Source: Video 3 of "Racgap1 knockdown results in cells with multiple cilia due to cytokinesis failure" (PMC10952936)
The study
The authors re-analysed a whole-genome siRNA screen on primary cilia and followed up one gene, Racgap1, in cultured mouse and human cells, comparing knockdown with a scrambled control siRNA (siScr).

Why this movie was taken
It is part of the live imaging that tracks cell division and cilia in real time. The cells appear to be mouse kidney collecting duct cells (mIMCD3) stably expressing the serotonin receptor 5-HTR6 fused to GFP, which marks the ciliary membrane; the other line used expresses LifeAct-GFP (F-actin). The line is inferred from the look of the frames. The caption does not give the treatment: it is either siScr or siRacgap1, and which one is unsure. Single panel, one greyscale channel, GFP shown in white, no labels. The methods state one image every 5 min on a Nikon Biostation at 37°C, for up to 24 h; the file has 80 frames, and no clock or scale bar is printed.

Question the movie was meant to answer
How do the cells and their cilia behave over time under this siRNA treatment?

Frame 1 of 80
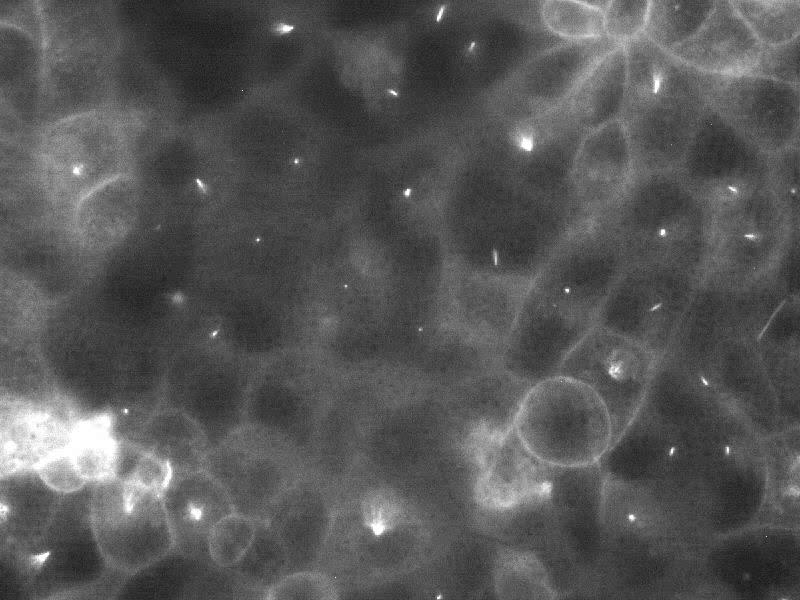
These kidney collecting-duct epithelial cells form a crowded sheet, and many carry a primary cilium: a single, non-motile antenna built on the mother centriole in a cell that is not dividing. 5-HTR6-GFP is a receptor that concentrates in the ciliary membrane, so scattered cells show one short bright rod, or a dot where the cilium probably points along the viewing axis. Weaker receptor signal outlines some plasma membranes, and the compact patches beside a few nuclei are probably receptor in the Golgi or endosomes.

Cilium and cell cycle share the centrioles, so cells generally resorb or shed the cilium before mitosis and regrow it afterwards. Racgap1 links the two problems. With the kinesin KIF23 it forms centralspindlin, which bundles midzone microtubules and helps activate RhoA through Ect2 for furrowing. Losing it would be expected to cause failed cytokinesis and binucleate cells, but this movie's treatment is unknown.

At the start, ciliation is widespread and cilia vary in length. One large, smoothly round profile without an obvious cilium could be a cell rounded for mitosis, or a swollen bleb or vacuole; later frames should decide. The intensely labelled cluster with small round membrane profiles probably contains high-expressing or stressed, blebbing cells. One frame cannot show division or its failure.

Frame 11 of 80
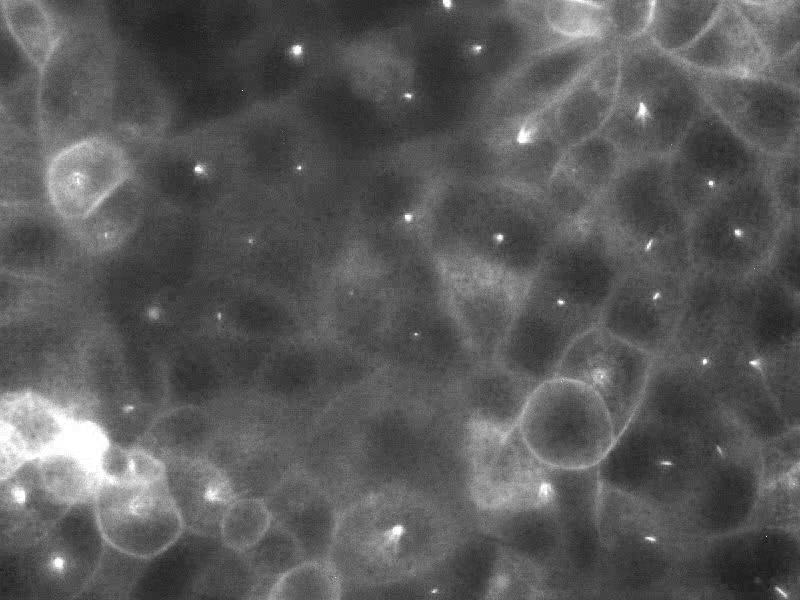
Over these roughly 50 minutes the sheet stays ciliated, and the cilia mostly change posture. Many keep their place in the cell but switch between rod and dot: the long rod at the far-side margin soon becomes a compact spot. Because this happens between neighbouring frames, and reverses in some cells, the cilia are probably tilting on their basal bodies rather than being rebuilt. Primary cilia do not beat, so fluid movement and shifting apical surfaces probably push them; fan-shaped signals with a bright apex fit a shaft swinging during exposure.

The large round profile keeps its size and shape, which weakens the case for normal mitotic rounding and favours a vacuole or bleb, though an arrested cell remains possible. Elsewhere, one cell becomes more sharply outlined against its neighbour across a straight, bright membrane interface. They could be recent daughters, but no furrow is visible. Membranes in the high-expressing cluster also remodel. I see no clear division or failed division.

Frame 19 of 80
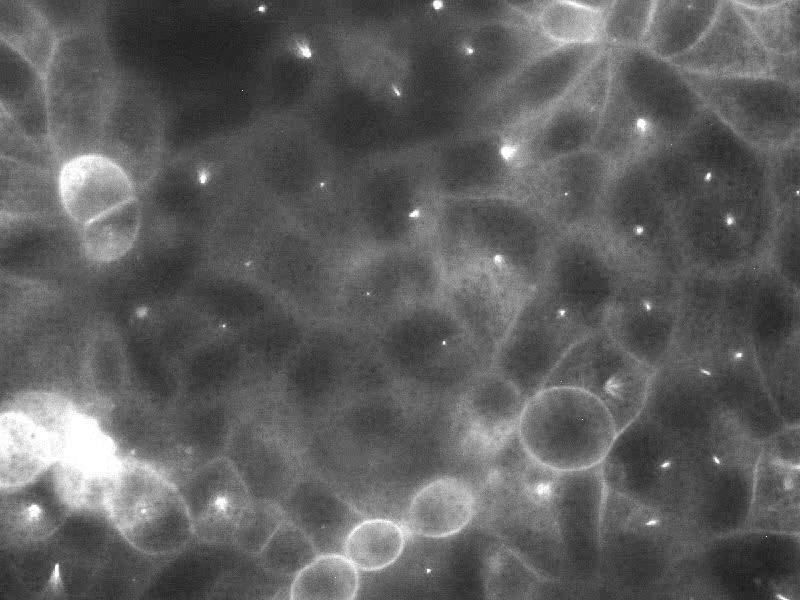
One ciliated cell has now gone through division, the first clear one here. At the start of the interval, the broad cell near the near-side margin carried a bright cilium. Within about 5 min that signal vanished, and the cell became an outlined, elongating oval. In IMCD3 cells, live imaging found that cilia are lost mostly by rapid whole-cilium shedding (PMC6699714), and such abrupt loss with no return before division fits that better than tilting, although movement out of focus remains possible. The oval kept a dark, receptor-free nucleus for about 20 min. That area then filled with signal, probably as the nuclear envelope broke down, while the cell elongated, and within another 5 min two small round daughters lay along its long axis, neither with an obvious cilium. So few images between nuclear loss and furrowing is quick for a mammalian cell, so the true interval may exceed the stated 5 min.

Their separate outlines show that the furrow ingressed. That does not reveal the treatment, since knockdown can be uneven and a furrow can regress before abscission.

The large round profile outlasts this whole division, favouring a vacuole or bleb. Beside it, a receptor-rich patch forms transient membrane rings and fades, probably through vesicle remodelling.

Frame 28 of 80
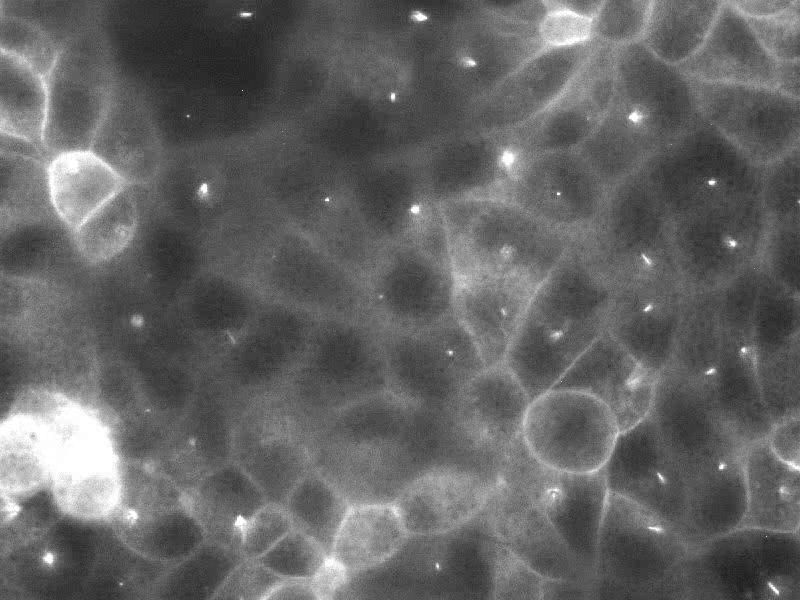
The newly divided cells are leaving mitosis by re-spreading into the epithelium. Within about 10 min, the rounded profiles near the near-side margin lose their tight circular outlines. One becomes polygonal and the other long and dim, which fits falling cortical tension and renewed adhesion to neighbours. A membrane still separates them at the end of the interval, about 50 min after they appeared as a pair, and a dark nuclear area is returning in the dim one, so the furrow has not visibly regressed. That argues against early cytokinesis failure here, but abscission cannot be judged. Neither shows a clear cilium yet.

The round cell cut off by the near-side edge of the field, touching the polygonal daughter, also changes. It had already lost its dark nuclear area, and its circular outline now disappears within about 5 min, leaving a small, intensely labelled body at the contact. It may have divided largely out of view, the body being furrow membrane or a cell fragment, but a bleb would look similar.

The bright pair sharing a straight interface stays partitioned, while its larger cell turns from rounded to angular as neighbouring junctions probably pull on it.

Other cilia keep switching between dot, rod and fan, so widespread ciliation persists. The large round profile is unchanged.

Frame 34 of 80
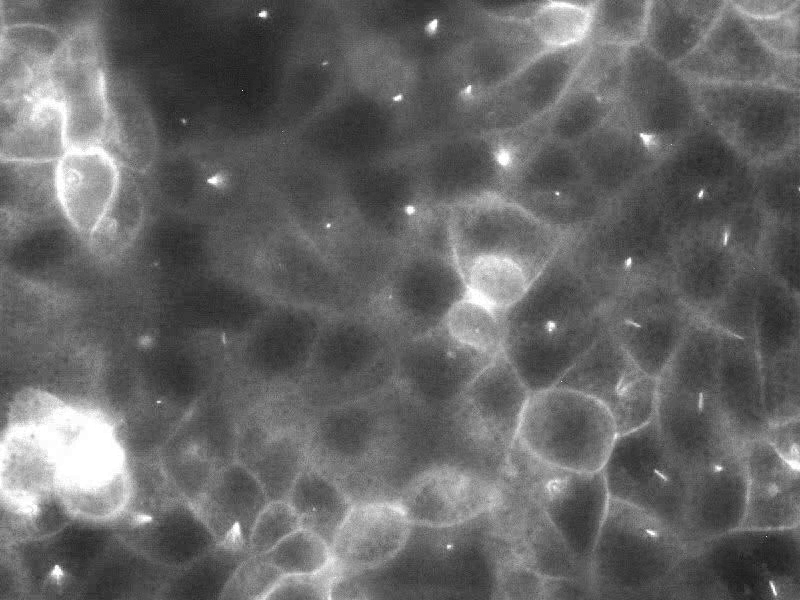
Mitosis now runs through several cells. The clearest is in the centre of the sheet, where a cell draws its angular body into a sphere within about 10 min as mitotic cortical tension rises. Its dark nucleus fills with signal as it rounds, probably at nuclear-envelope breakdown, and some 10-15 min later it has become two round daughters. The brighter receptor outline probably reflects membrane gathered around a taller, smaller cell, not new synthesis. A short cilium-like rod there beforehand can no longer be followed once rounding begins. The daughters' unequal profiles may reflect a tilted division; the bright contact between them shows furrow ingression, but not abscission.

At the far left edge, another cell rounds, its dark nucleus shrinks and fills, and within about 5 min it pinches into two lobes. A bright membrane then separates them before their outlines relax and blur, so division is likelier than blebbing. The cell beside it has just followed: its own dark nucleus, present 5 min earlier, has filled with signal as the cell elongates.

The earlier near-side daughters remain partitioned about 80 min on, without clear cilia. The large round profile becomes slightly angular where neighbours attach, so an intact, swollen cell is more plausible than I suggested.

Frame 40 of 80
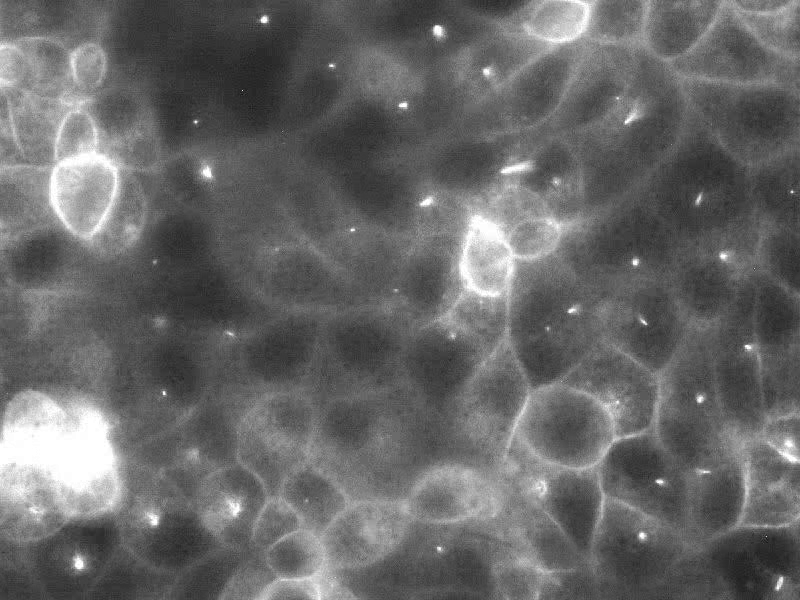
Two more cells go through cytokinesis. At the far left, the cell that had just lost its dark nucleus pinches in two within about 5 min. Two small ovals with separate bright rims result and draw apart over the next 10 min, as daughters do while their cortices are still tense.

In the centre, the triangular neighbour against the earlier daughters follows. Its dark nucleus fades between about 5 and 15 min, leaving an evenly bright interior, which probably marks nuclear-envelope breakdown as cytosolic and nuclear contents mix. The cell draws in and its outline brightens, though neighbours keep it cornered rather than spherical. It then indents from one side and within 5 min becomes two unequal profiles. One-sided, fast ingression fits a RhoA-driven furrow, but ingression alone does not show that Racgap1 is normal, and abscission is unproven. The unequal sizes may reflect tilt.

The earlier central division itself was clear, but its upper daughter becomes overlapped by the triangular cell and can no longer be followed separately, so its later fate is open. The lower daughter loses its round outline, probably by re-spreading.

A bright cilium beside the dividing cell stays a dot throughout, then lies down as a rod, so it probably belongs to a neighbour.

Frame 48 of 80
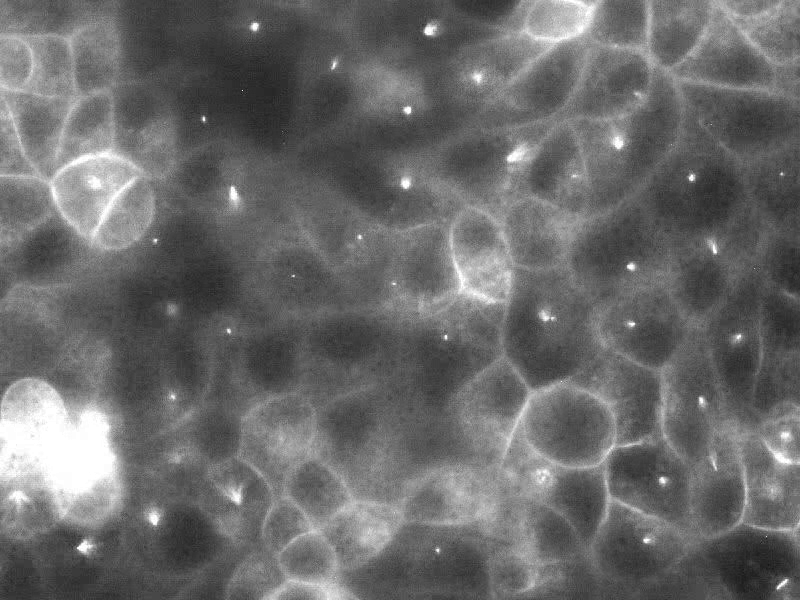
The central daughters are leaving mitosis and rebuilding interphase cells. The smaller one loses its tight outline within about 5 min and becomes a dim, angular cell; its brighter sister relaxes more slowly. By about 35 min, a single dark, receptor-free area has returned in each, most clearly in the brighter sister, probably as a re-formed nuclear envelope excludes the receptor-bearing membranes again. Receptor signal gathers on the other side of that nucleus, perhaps in a reassembling Golgi. A slanting membrane also crosses that end of the cell, so some of the signal may sit in a thin overlapping neighbour, possibly the earlier daughter that was lost from view. With a membrane between the sisters and one apparent nucleus each, there is no sign of furrow regression or binucleation, though abscission remains unseen. Neither has a clear new cilium.

At the far left, the two ovals left by the recent division re-spread. They lose their round rims within about 15 min and become straight-sided compartments, still separate about 65 min after the cell pinched in two. Below them, the bright partitioned pair broadens and dims; its larger cell gains a bright spot that may be a cilium or an endosome.

Elsewhere cilia only change posture, and the large round profile is unchanged.

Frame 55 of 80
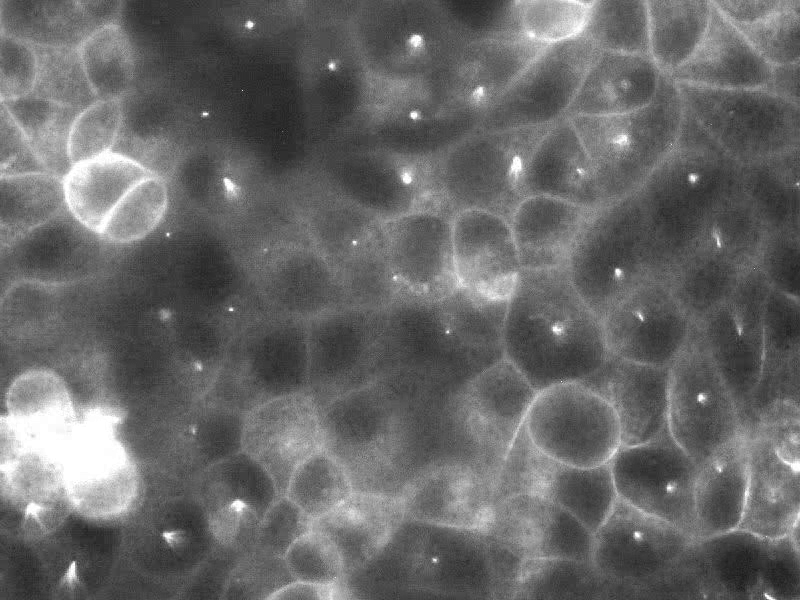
The central post-mitotic cells settle further into interphase, and no new division appears in these 35 min. The brighter daughter broadens and shows one dark nucleus at one end. Receptor signal gathers into a cap at the other end, as expected if Golgi and endosomes have reassembled beside a closed nuclear envelope, though the cap may partly lie in the thin overlapping neighbour seen earlier. The cells on either side gain clearer borders, each around a single dark area, probably as they rebuild lateral contacts or rise into focus. Nothing suggests fusion or a second nucleus, but none of these cells shows a definite new cilium.

A cilium just beyond them goes from spot to long rod and back to spot within about 20 min, too fast and reversible for axoneme growth, so it is most likely tilting.

The bright pair keeps its partition. The spot in its larger cell fades, making a stable cilium there less certain, and a dark nuclear area comes into view there. Above it, the two far-left daughters turn from straight-sided to oval as their borders curve, but keep separate outlines about 100 min after their parent pinched in two, which argues against furrow regression.

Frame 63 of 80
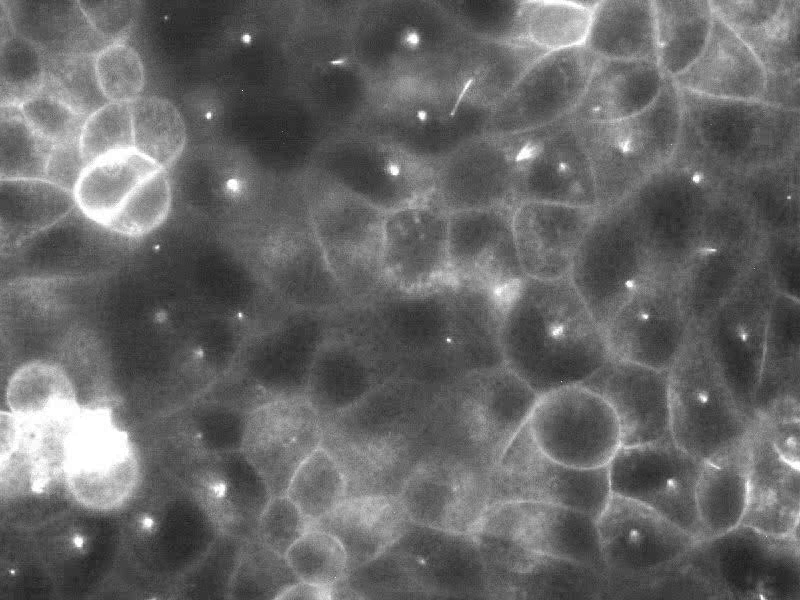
The brighter central daughter keeps relaxing toward an ordinary interphase shape. Its receptor-rich outline fades over about 20 min until it resembles its neighbours, probably as membrane once gathered around a rounded cell spreads out again. Its receptor cap shrinks to a compact patch at the cell corner, as a consolidating Golgi or endosome cluster might, although a squeezed neighbouring cell could leave the same patch. One dark nucleus remains visible, with no sign of a binucleate cell and still no definite new cilium.

Beside the bright pair at the far left, a second rounded compartment appears within about 10 min against an existing oval, across a straight interface. The oval neither rounds up nor shrinks first, so a neighbour or bleb bulging into view is likelier than division. The bright pair stays partitioned.

Cilia remain widespread. One far-side cilium changes from a spot to a long rod within 5 min, too fast for axoneme growth, so it is probably tilting. Near the high-expressing cluster, several fans become compact spots, perhaps under weaker fluid movement. The large round profile is unchanged.

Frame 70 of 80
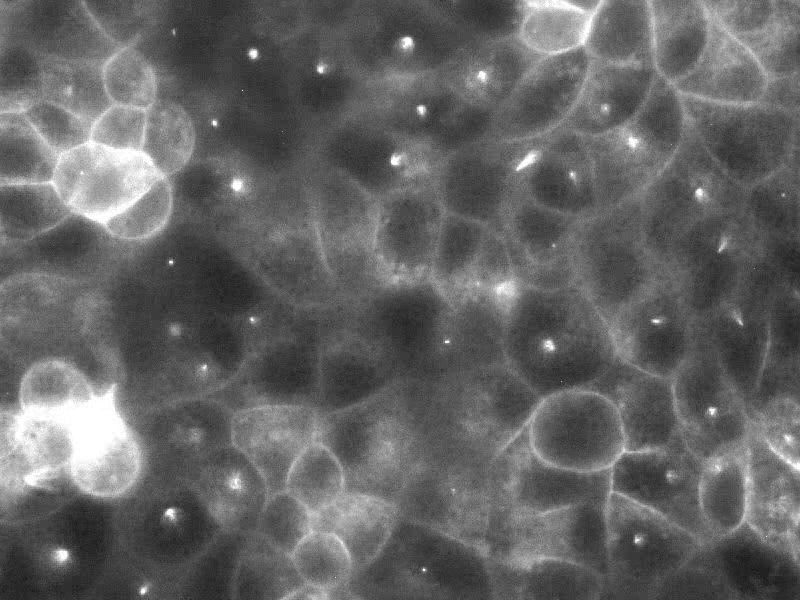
The brighter cell of the far-left pair may be entering mitosis while still wedged among its neighbours. It stays compact for about the first 20 min, then broadens within roughly 15 min, gaining corners where neighbouring membranes meet it. In the last 5-10 min its dark nuclear area fills with receptor signal until the interior looks continuous. Nuclear-envelope breakdown would do that, and the central triangular cell lost its nucleus in the same way while cornered, so rounding is not a requirement here. Receptor-rich apical membrane coming into focus above the nucleus remains an alternative. The boundary with its smaller partner persists, so this is not clear fusion.

The long far-side cilium shortens back to a spot within about 20 min, supporting tilting over axoneme growth, and fans reappear near the high-expressing cluster, so the earlier lull was temporary.

The large round profile remains slightly oval between its attached neighbours, consistent with a deformable, swollen cell. No cell furrows in this interval, and the central post-mitotic cells show no sign of binucleation or a definite new cilium.

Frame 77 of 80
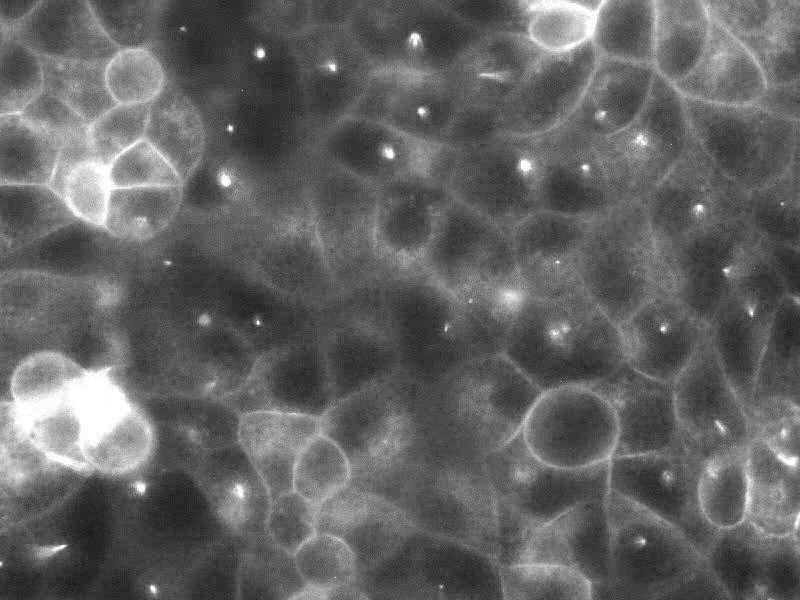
A further cell completes cytokinesis: the bright polygonal cell at the far left, beside its smaller partner. It stays one broad profile, filled with receptor signal and showing no dark nucleus, for about 10 min. Within the next 5 min it becomes two bright profiles separated by an intensely labelled contact, which supports nuclear-envelope breakdown as the cause of the lost nuclear area. Like the central triangular cell, it divided while cornered, probably because neighbours limited its rounding.

Ten minutes later one daughter is still compact and bright, while the other is a dim triangle with a dark interior. That may be a re-forming nucleus plus rapid re-spreading, so the daughters leave mitosis unequally. The partition persists for about 20 min, which argues for a working furrow but cannot show abscission or the treatment. Neither daughter has a clear cilium.

Above them, an oval cell becomes circular, possibly entering mitosis, though bulging could look the same. Elsewhere cilia still just tilt.

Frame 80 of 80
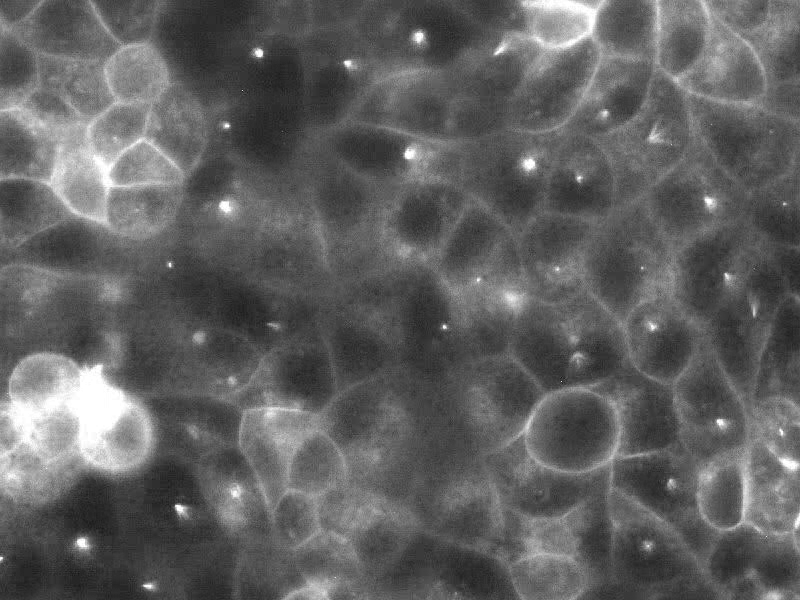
The last pair of daughters is leaving mitosis. Over these 15 min the compact far-left daughter dims, loses its smooth curved outline and gains corners as it re-spreads against its neighbours, probably while cortical tension falls. Its partition from the triangular sister is still sharp about 35 min after division, with no sign of furrow regression. The circular cell above them neither shrinks nor divides, so its mitotic entry remains unproven. In the near-side margin, one flat-topped cell becomes circular within about 5 min, through early mitotic rounding or junctional bulging.

At the edge of the high-expressing cluster, a thick, bright rod looks shorter, swings outward at full length and then disappears, all within 15 min. It may be a receptor-loaded cilium pivoting out of view, since the same place carried a dot or fan shortly before, or a membrane fold. Other cilia still switch between dot, rod and fan.

Across the movie, ciliation stays widespread and the divisions I could follow form partitioned daughters, without clear binucleation or definite new cilia. Cytokinesis can proceed here, which leans toward control-like behaviour, but abscission is not seen and the treatment is not shown.

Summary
In this kidney epithelium, each primary cilium sits on a centriole that the cell also needs for mitosis, so cilia and division are coupled. Over about 6.6 h at the stated 5-min interval, ciliation stayed widespread. Cilia switched between rod, dot and fan, often between neighbouring images, probably by tilting on their basal bodies.

Six divisions could be followed. A near-side cell lost its cilium signal at about 55 min, lost its dark nucleus at 80 min and was two round daughters by 85 min. A central cell rounded and split by 160 min. At the far left, an edge cell split at about 155-160 min and its neighbour at about 170 min. The central triangular cell split by 195 min and the brighter far-left cell by 360 min. A seventh cell, cut off by the field edge, may have divided at about 100 min.

Several daughters regained a single dark nuclear area. The high-expressing cluster kept remodelling, and one large round profile barely changed.

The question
Partly. Cells in this field keep cilia, and every clear division ended with separate profiles. In the pairs that stayed in view, partitions lasted from 35 min to over 100 min, with no clear furrow regression or binucleation. One central daughter was lost under a neighbour, and no daughter gained a definite new cilium.

The companion movies, also without a stated treatment, help. In Video 2 (probably LifeAct), many cells are multinucleate, and one furrows and then becomes binucleate within a few images. In Video 4, which resembles this movie's cell line, a cell loses its cilium, rounds and re-spreads as one large cell, later with more than one ciliary spot. These are what Racgap1 loss would predict. Video 1 shows mostly single nuclei and a completed furrow. This movie behaves more like Video 1, so siScr is likelier, but incomplete knockdown is not excluded because another cell in Video 4 does furrow. Labels, and nuclear and midbody markers, would settle it.

Times are nominal. Video 1 prints a clock that steps 9 min, not 5. If this movie used the same step, it would span about 12 h. Here only one to three images separate loss of the nucleus from furrowing, so the true interval may be longer than stated.

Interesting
1. The first dividing cell lost its cilium signal between two images, about six images before its daughters appeared. In IMCD3 cells, rapid whole-cilium shedding is the main mode of loss (PMC6699714), but movement out of focus is possible here. Confidence is moderate, from one cell. Fast z-stacks with axoneme and centriole markers would test it.

2. The triangular cell and the brighter far-left cell divided while staying cornered, and their daughters looked unequal. Crowding may limit mitotic rounding and tilt the spindle. Confidence is moderate for the shape and low for the cause. Compare sparse and dense cultures using tubulin and DNA markers, with 3D volumes.

3. The large round profile stayed within about 10% of its starting width and height at nearly all times measured, while neighbouring borders stayed attached (frames 1-80). It may be a swollen or arrested cell, a vacuole or a fluid-filled dome between cells. Confidence is high for persistence and low for identity. A DNA dye, junction staining, an extracellular fluid tracer and z-stacks would identify it.

